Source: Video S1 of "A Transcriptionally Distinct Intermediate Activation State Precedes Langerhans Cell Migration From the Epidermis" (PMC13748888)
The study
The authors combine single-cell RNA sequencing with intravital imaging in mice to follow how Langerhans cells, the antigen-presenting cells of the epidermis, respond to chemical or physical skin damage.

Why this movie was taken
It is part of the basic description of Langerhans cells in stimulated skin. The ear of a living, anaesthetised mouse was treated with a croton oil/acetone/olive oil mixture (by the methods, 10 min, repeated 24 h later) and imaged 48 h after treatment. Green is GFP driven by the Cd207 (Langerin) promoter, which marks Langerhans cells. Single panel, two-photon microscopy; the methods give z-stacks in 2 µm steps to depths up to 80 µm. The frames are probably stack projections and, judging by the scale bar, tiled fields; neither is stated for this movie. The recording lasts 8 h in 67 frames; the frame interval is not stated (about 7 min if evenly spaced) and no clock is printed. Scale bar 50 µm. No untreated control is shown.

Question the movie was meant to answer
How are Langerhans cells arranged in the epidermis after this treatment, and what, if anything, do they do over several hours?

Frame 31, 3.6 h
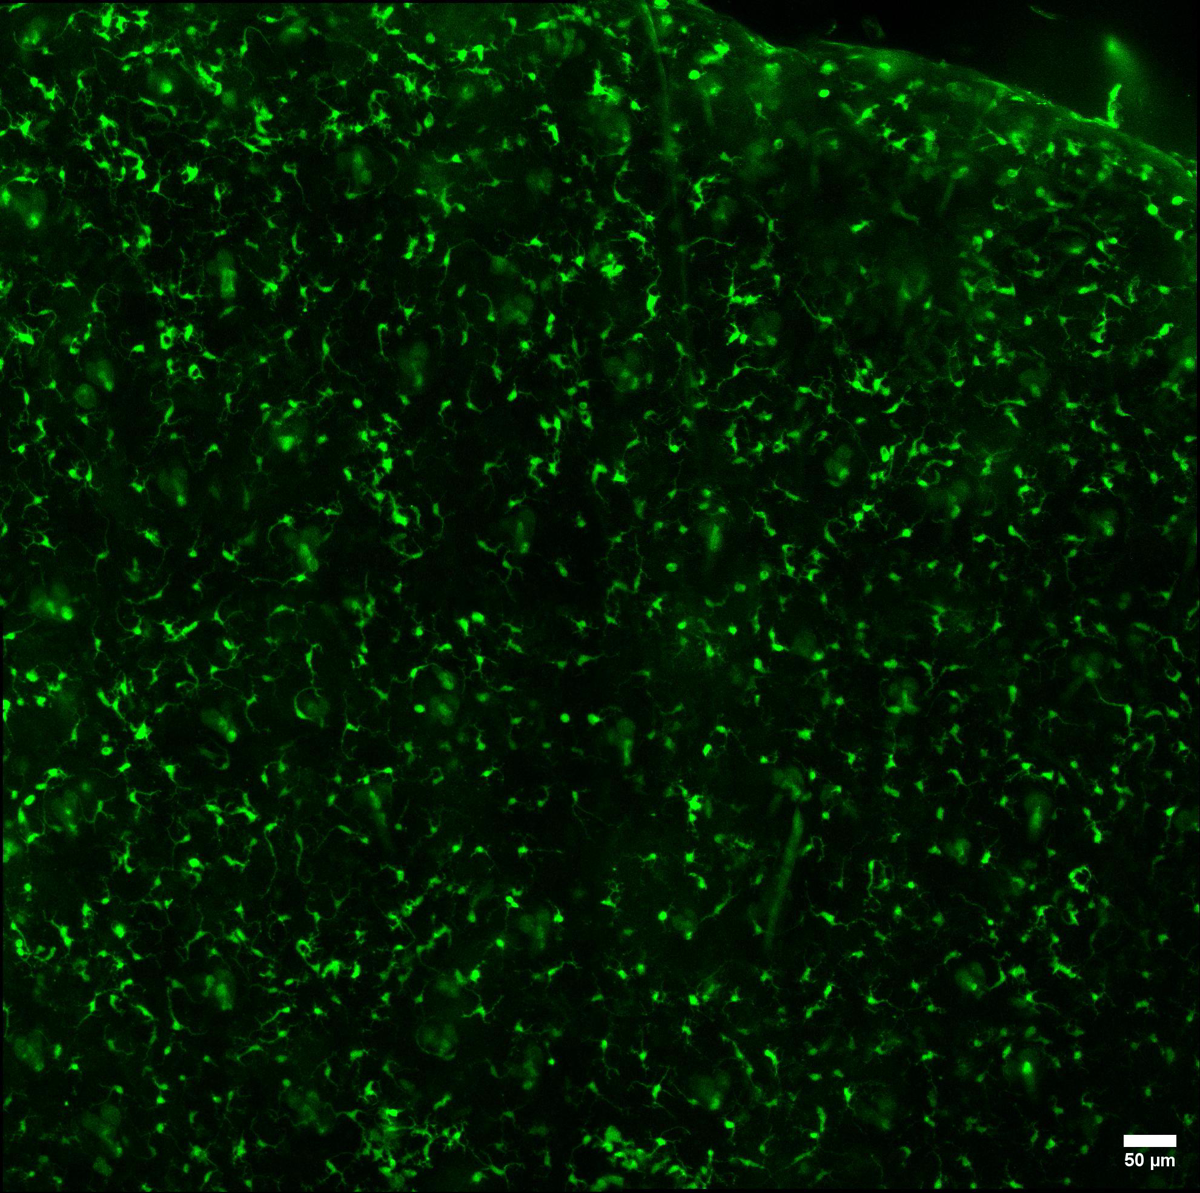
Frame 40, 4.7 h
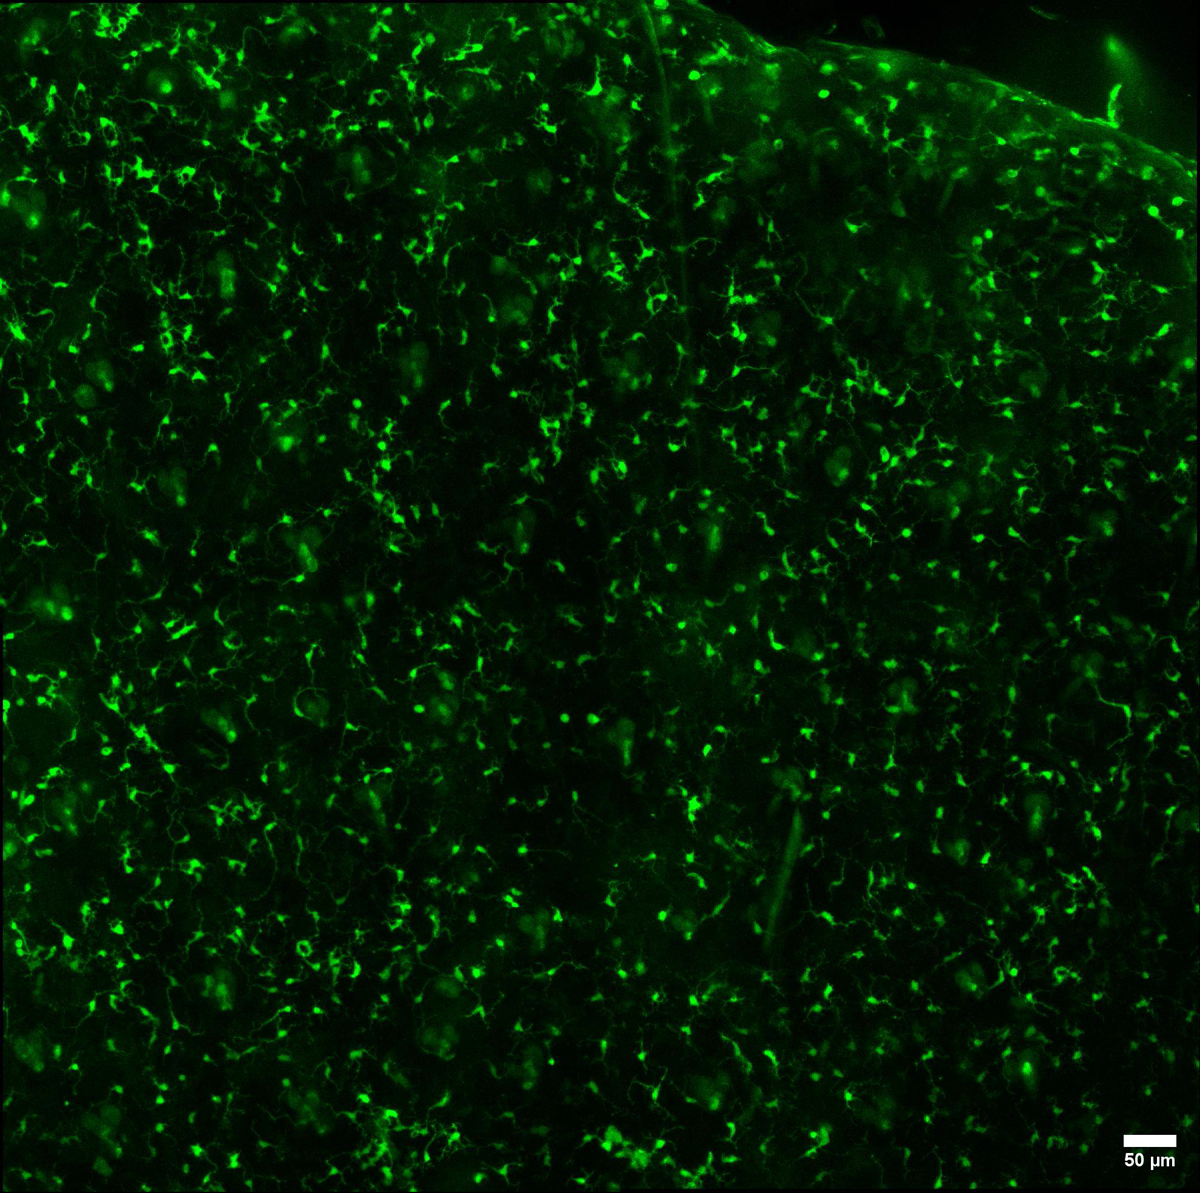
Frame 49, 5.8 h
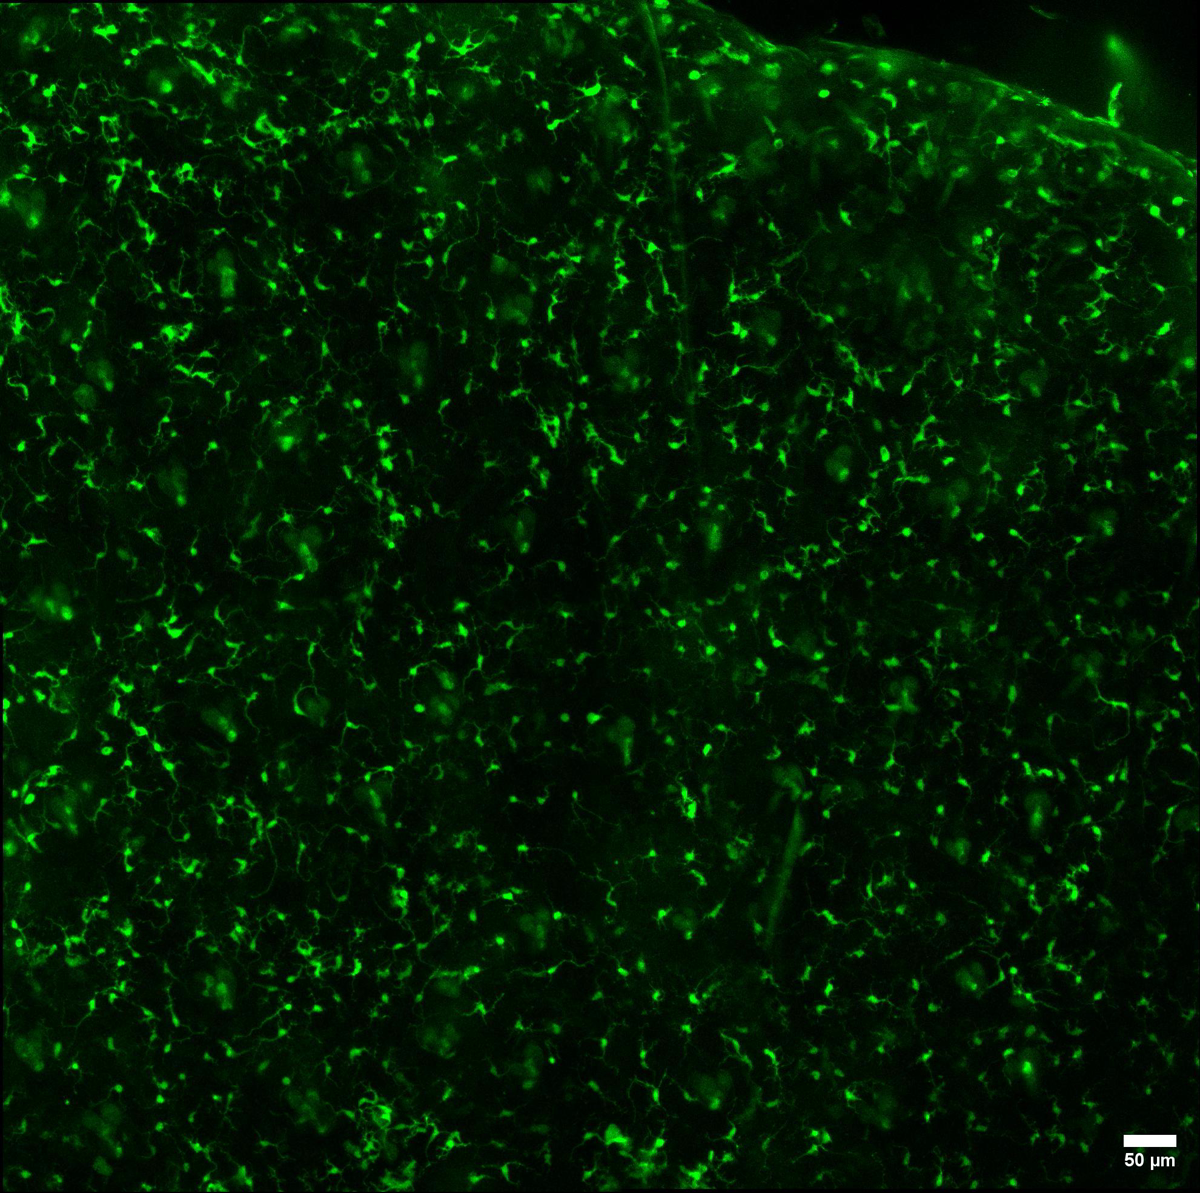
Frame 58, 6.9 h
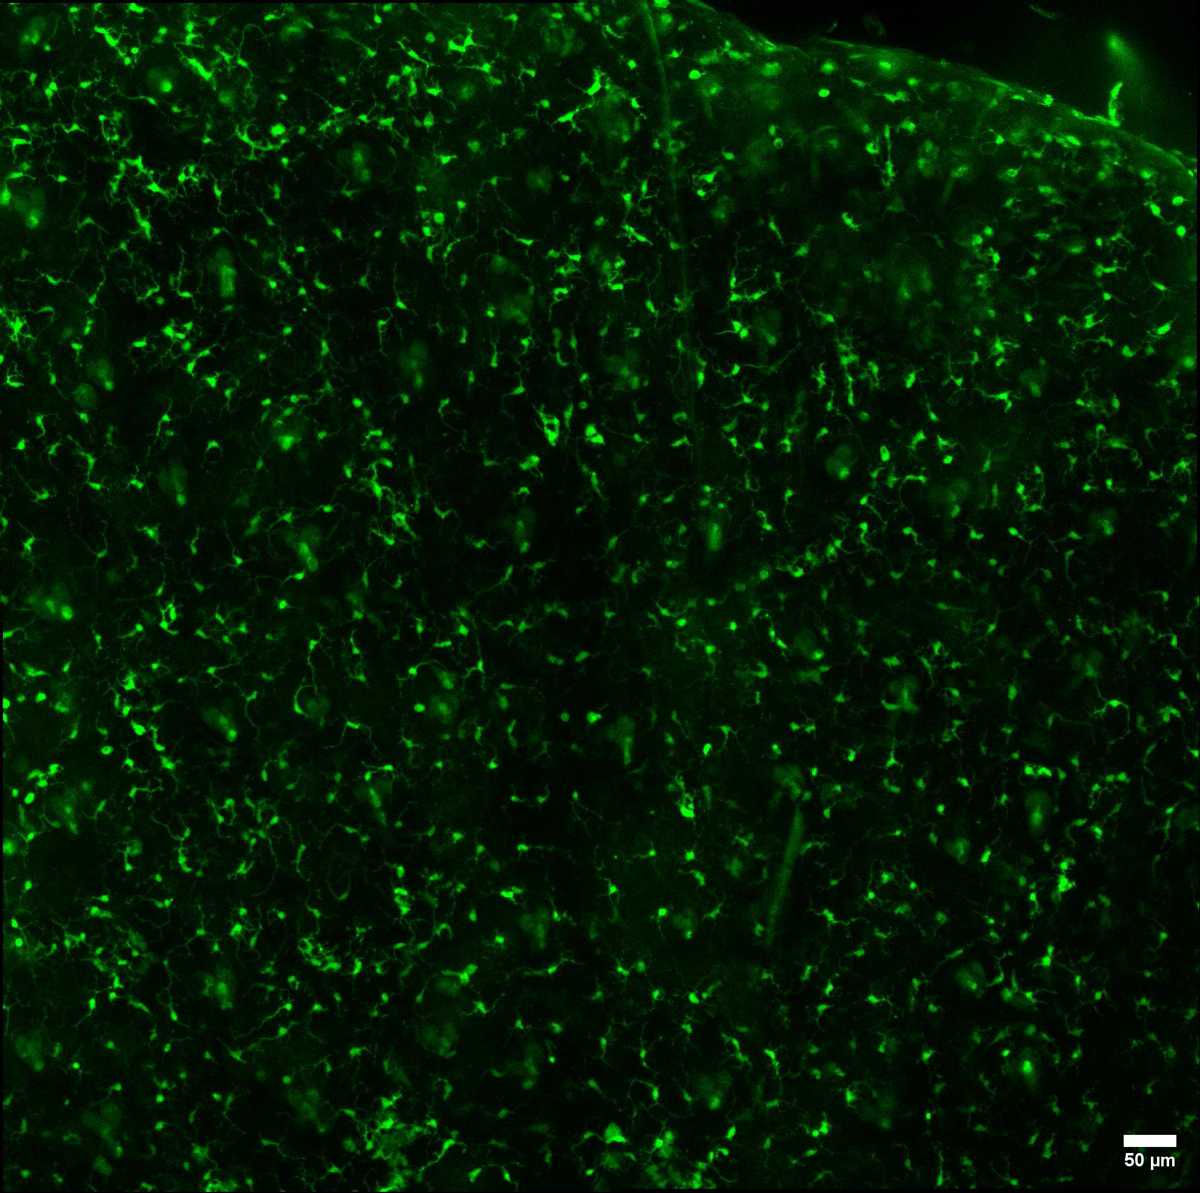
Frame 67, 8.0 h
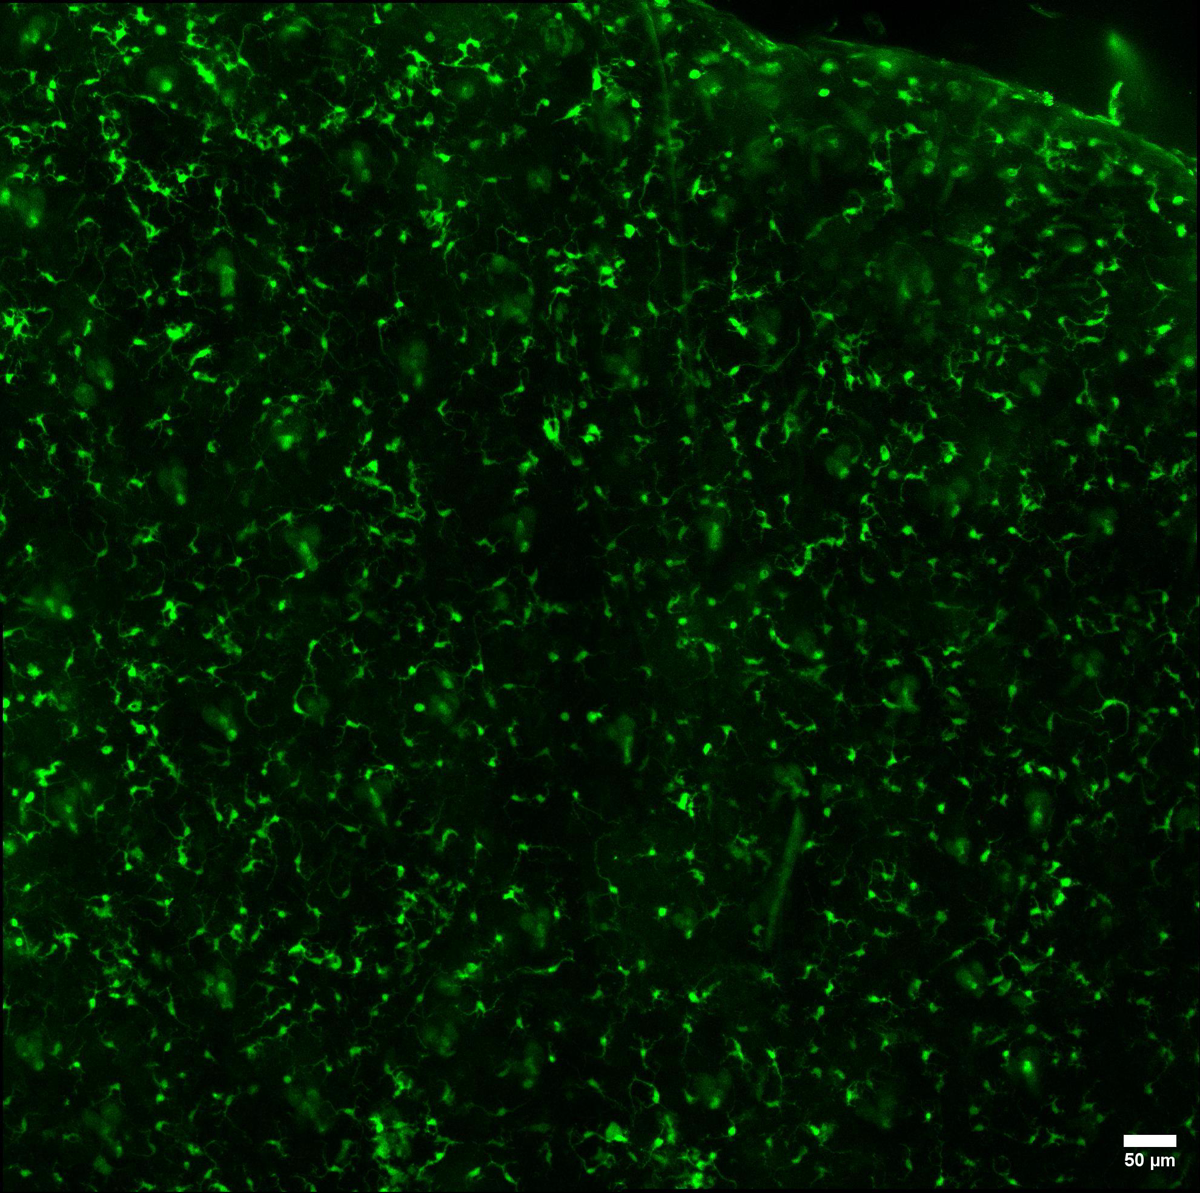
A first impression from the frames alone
Scattered Langerhans cells assemble into a straight, nearly continuous file over about three hours. At 0.0-4.0 h these cells are scattered and no line is evident. From about 4.7 h bodies and arms fall into a diagonal file. By 5.8-6.3 h it spans roughly 150-200 µm, and from 6.8 to 8.0 h part of it becomes a dense strand of interlocking loops. The notes report the interlocking but do not explain why scattered cells should become collinear. The file does not obviously trace a visible follicle or the ear margin. Inference: the cells may gather along an unlabelled linear structure (nerve, vessel, skin furrow, microscopic crack in the barrier) or be drawn into line by contact with each other. The earlier chain between follicles, which loosened by 2.5 h, may be the same kind of structure at another stage.

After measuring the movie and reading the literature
A few neighbouring Langerhans cells drift into line
In one irritated mouse ear, one group of about seven neighbouring Langerhans cells (two nearly still, five moving) came to lie along one short line over eight hours, but movement at random in a field of about a thousand cells could produce such a line-up, so it does not need a hidden track.

First, the limits. The tests that would name a cause cannot be run: there is one channel, one movie, one treated ear and no untreated control movie. The result is one event in one field.

Langerhans cells normally keep regular spacing in the epidermis, and the source paper shows that croton oil disturbs it by about two days. The reader saw a group fall into a straight file and suggested an unseen track or mutual contact.

The line-up is real. Following the bodies shows that it is made of cells that were neighbours from the start. Two stay almost still. Six mobile tracks shift 17-29 pixels (about the same in micrometres) and end as four or five bodies, because two pairs merge or touch. Scatter about the fitted line falls from 12.0 to 4.6 pixels over a constant span of about 137. Drift, seams and refocusing do not explain this.

The description needs correcting. Straightening is gradual, with half of it before 4.3 h. The next cell along breaks the line: all nine tracked cells straighten only from 12.1 to 8.8. The strand is a ring and then a bent strand, continuous by threshold only in the last frame and only at the lower threshold. Strip counts and a fixed-band measure did not show the change.

Is it more than chance? For these cells, chosen afterwards, random directions rarely do as well (0.05%; 0.03-1.1% leaving one out). Across the whole field, with overlaps forbidden, six-cell lines form as often as observed in 23-75% of runs, and form no more often than they disperse. A seven-cell line like this one arises in 10-13% of runs, a figure biased in favour of the file by hand-stitched tracks. My first null, without exclusion, gave 53% and was too lenient. So chance is not excluded and not proved.

I commit to unguided short-range movement (about 55%). Contact between cells is the main rival (28%): rings and another chain are visible in the same field, though pairs of cells show no general attraction. A hidden structure is less likely (12%); nothing in the background marks one, but it is unlabelled. Cause is untested in every case.

The source reports loss of spacing but, in what could be read, no files. Rows visible by eye in its Pcdh7-knockout skin are a lead, not evidence for this movie. The nearest opened work, PMC13418046, finds movement near wounds independent of neighbours. What is left as new is one tracked example of a known disorder. Nerve, vessel and collagen labels in several treated and untreated ears would decide.

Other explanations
(1) Mutual contact helps form the chain, 28%. For: arms meet, a ring forms at frames 60-62 and becomes a strand; another contact chain near (380,470), of different direction, is present at frame 1 and remodels to frame 67; a cluster between follicles loosens and re-forms. Both were chosen by eye, not counted in the field. Against: no net clustering (nearest neighbour 22-23 px throughout; fraction closer than 14 px 0.134 to 0.102); pairs do not approach more in forward than reversed time (15-30 px: 4.5% against 3.2% shrink; 30-45 px: 8.9% against 12.5%).
(2) Hidden linear structure (nerve, vessel, furrow, crack), 12%. For: local convergence from two sides; in fixed Pcdh7-knockout skin (Figure S11B, different condition) rows lie beside dark creases by eye. Against: the static background shows no line under the file though it shows other linear structures. Needed test (nerve, vessel, collagen or barrier label) cannot be run: one channel.
(3) Focus change revealing an existing file, 4%: bodies are followed from frame 1, but frames are probably projections and depth is unavailable.
(4) Tile seam, 1%: file is diagonal, about 150 degrees in image axes, and cells move continuously.

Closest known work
Nearest opened paper for behaviour: PMC13418046 (opened by keyword). Same: Langerhans cells imaged live in mouse skin 2 days after damage become mobile. It reports movement that is irregular and independent of neighbours near wounds, which supports the unguided reading. Differs: wound, not croton oil; no file described in the passages read. PMC13748888 (source, opened): same movie, spacing loss as Voronoi statistics. PMC12154774 (its preprint, opened by keyword): same. PMC12372016 (search abstract only): aggregated CD207+ cells in human spongiosis, fixed tissue. PMC2583051 (search abstract only): Langerhans cells sessile, occasional dendrite movements. Searches for chains, strings and nerve-aligned cells found no live assembly of a file, in open papers only. Left as new: a tracked account of one group lining up, n = 1, no more frequent than nulls allow.

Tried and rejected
Strip counts: unchanged 7-8 early and late at the site; its ±40 px jitter null ignores spacing, so its excess of lines is not used. Fixed-axis band signal: fell, offset axis; reported as against. Component length: threshold-dependent. Selection with uninterrupted tracks: only 2-4 sets, no seven-cell set. Permuted-displacement null without exclusion: too lenient (53% and 95%); replaced by a check. Seam periodicity by Fourier analysis: inconclusive.

